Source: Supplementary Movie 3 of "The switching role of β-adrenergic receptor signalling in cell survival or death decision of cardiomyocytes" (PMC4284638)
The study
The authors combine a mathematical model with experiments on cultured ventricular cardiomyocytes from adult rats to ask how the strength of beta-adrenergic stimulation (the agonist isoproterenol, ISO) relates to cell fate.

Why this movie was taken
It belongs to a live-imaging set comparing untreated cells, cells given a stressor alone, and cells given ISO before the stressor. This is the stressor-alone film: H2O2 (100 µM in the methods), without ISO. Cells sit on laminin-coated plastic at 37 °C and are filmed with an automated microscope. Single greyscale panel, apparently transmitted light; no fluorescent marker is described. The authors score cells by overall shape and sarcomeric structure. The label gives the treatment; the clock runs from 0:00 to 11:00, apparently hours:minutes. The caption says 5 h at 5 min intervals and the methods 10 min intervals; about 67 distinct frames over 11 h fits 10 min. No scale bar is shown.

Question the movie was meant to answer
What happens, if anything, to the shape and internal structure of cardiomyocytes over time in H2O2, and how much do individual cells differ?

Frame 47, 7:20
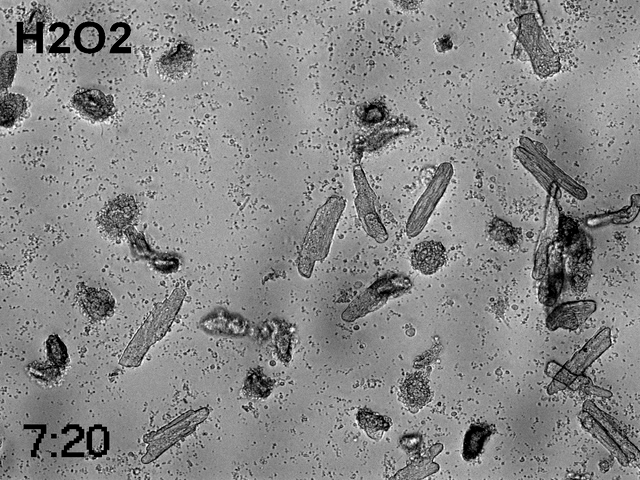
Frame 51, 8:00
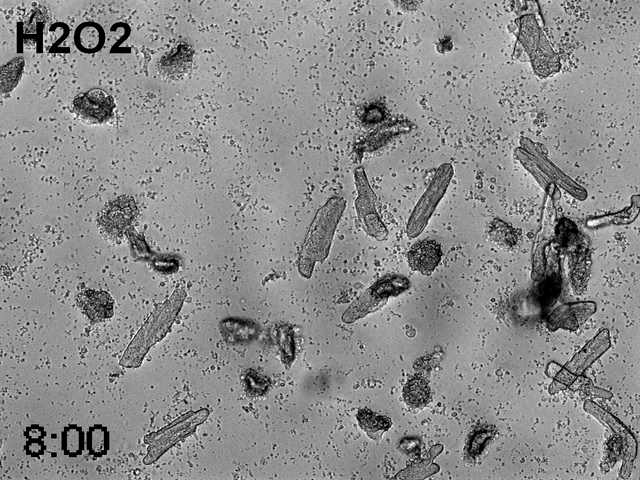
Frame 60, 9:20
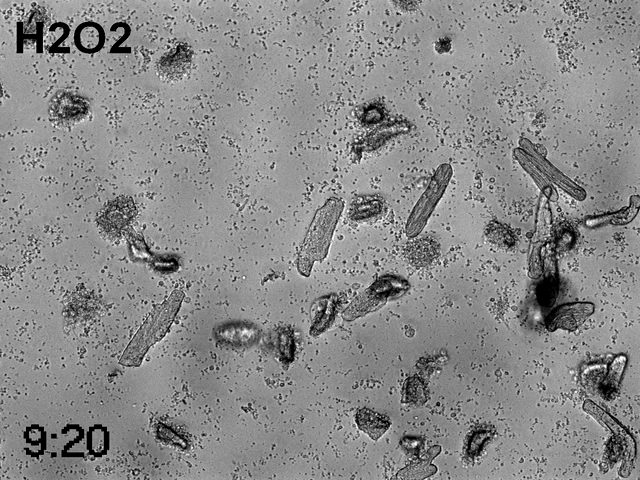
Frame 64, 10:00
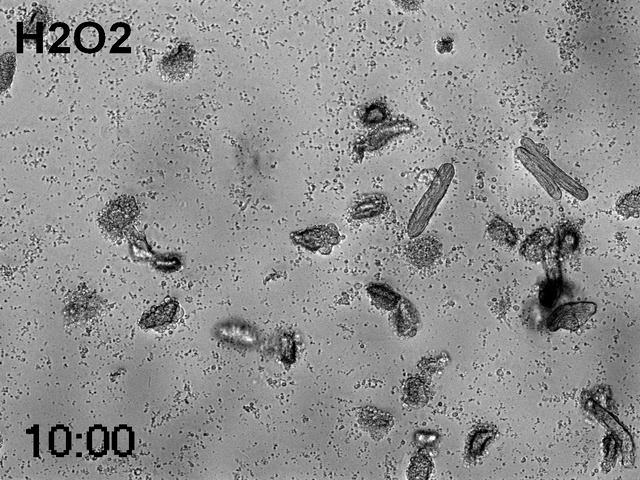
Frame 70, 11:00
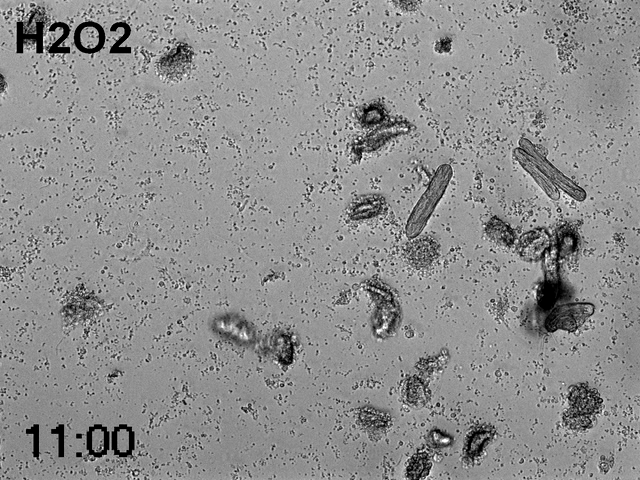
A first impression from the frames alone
Long after contraction, some dead-looking cells appear to raise a large clear bleb. Seen, at the limit of resolution: around 8:30 to 9:00 the upper-left mass shows a smooth, clear, rounded outline projecting beyond the dark core. A similar clear bulge lies beside the crumpled cell in the right-hand clump at 8:50 to 9:00. The notes do not describe this. Inference: the surface membrane may be lifting off the contracted myofibrils as water enters. That would make swelling a separate stage between hypercontracture and the pale granular state, and would mean the membrane was still sealed enough to hold pressure hours after contraction. The upper-left cell had contracted about three hours earlier.

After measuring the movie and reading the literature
Some collapsed heart cells grow clear membrane blisters
In this film 2 of 12 heart muscle cells that were followed after shrivelling in peroxide showed a large, clear, thin-walled blister hours later, while others went straight from dark clump to pale debris, so the blister is not a step that every dying cell takes.

Adult rat heart cells in peroxide stay rod-shaped for hours, then collapse one by one into dark masses. The first reader thought two such masses later raised a clear bleb. Enlarged frames confirm it, in 2 of 12 masses followed; six of the twelve were only sampled. Whether the bleb is sealed or driven by water entry is untested and cannot be tested without a dye or an osmotic change.

The upper-left cell collapsed between frames 34 and 36, around 5:30. A tiny clear dome appeared and vanished. About an hour and a half later, from frame 46-47, one smooth dome rose from the same edge; by frame 51 it had a thin continuous outline and a clear interior. Its drift-corrected top rose about 6.6 pixels between frames 42 and 55, then slipped back 1.4 at 56, while nearby debris stayed equally sharp. Against true swelling, the area of the whole object did not rise, though the mask may miss clear parts. The cell then rolled with its dome, and at frame 59 was a displaced granular mass without one. That fits rupture, but rolling could also hide the dome.

The right-hand cell differs. Its envelope has a much fainter wall, shows on both sides of the core and turns with it in frames 53-59. It was recognised only after the core lightened around frame 40, although an overlapping cell blurs that timing. One ionomycin-treated cell shows a similar faint vesicle together with its switch from dark to granular. These may be leaky envelopes.

Is swelling a separate stage of dying? Not as a rule. Only 1 of 12 masses shows a large bleb before paling. Two neighbours paled within about three frames and a third in steps, without a large bleb; a fourth showed at most a small bulge. Two of the three clear examples across movies show the reverse order.

Other movies: clear in ionomycin, suggestive with high isoproterenol plus peroxide, not seen in the sampled parts of control and low isoproterenol. Supplementary Movie 9 is an enlargement of this film.

The paper describes sarcomere loss and rounding, not blebs; Figure 4g stops at five hours. The supplement was word-searched only. Contraction followed by membrane disruption is reported in rat cardiomyocytes under a phospholipase, and blebbing with rupture is a recognised feature of oncosis (abstract).

Conclusion: the blebs are real, most likely membrane lifted from a contracted core, a new sighting of a known kind of event in a minority of cells.

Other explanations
1. Focus halo: against, because the outline is asymmetric, anchored, lasts many frames at stable debris sharpness and turns with the cell; about 2%.
2. Floating bubble or overlying object: against, because the dome rises in place and the right-hand arc keeps its attachments while the core tilts; about 3%.
3. Rolling exposes an older bleb rather than one growing: for, a small dome existed at f36, the cell rolls at f56-57, and whole-object area did not rise; against, f46-55 shows gradual rise while core and side knob stay put. About 20% for the upper-left cell, about 40% for when the right-hand envelope formed, since another cell overlapped it.
4. Leaky empty envelope left standing as the core shrinks, without pressure: fits the very faint wall of the right-hand and ionomycin cells and their appearance after lightening; about 50% for those, 25% for the upper-left cell.
5. Apoptotic blebbing: small rounded knobs occur, but the single late clear dome looks more oncotic; no marker decides it.

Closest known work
Nearest opened: PMC13705572 (passages only): isolated adult rat cardiomyocytes under viper phospholipase A2 show a variable lag, calcium rise, hypercontracture, then plasma-membrane disruption. Same: cell type, contraction before membrane failure, cell-to-cell spread. Differs: toxin, and a late clear bleb was not in the passages returned. What is left as new is only the sighting of a large clear bleb hours after collapse in peroxide, in 2 of 12 cells.
PMC3513597 (not opened; abstract): oncosis, including under oxidative stress; sodium entry and volume increase are required for membrane blebbing and rupture. Same: proposed mechanism. Differs: not this cell or timing.
PMC8293990 (not opened; abstract): osmotic swelling and blebbing in pyroptotic astrocytes. Differs: cell and death route.
Sarcolemmal blebs on hypercontracted cardiomyocytes are recalled from older ischaemia and metabolic-inhibition work; this is a lead, not located in the searches.

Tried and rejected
Automated circle fitting as a bleb detector: locks on to core edges before frame 50, so only outline height is used. Whole-object area as a swelling measure: no net rise in the upper-left cell, against inflation, though the mask may miss clear area. Core brightness as a lysis marker for the upper-left cell: 0.74 at f57 to 0.79 at f59 but 0.76 at f60 with the cell moving and partly leaving the window, so equivocal. Cell G gave no sharp brightness step although its granular halo is visible. Supplementary Movie 9 as a replicate: rejected, same footage. Focus halo and floating bubble: rejected.

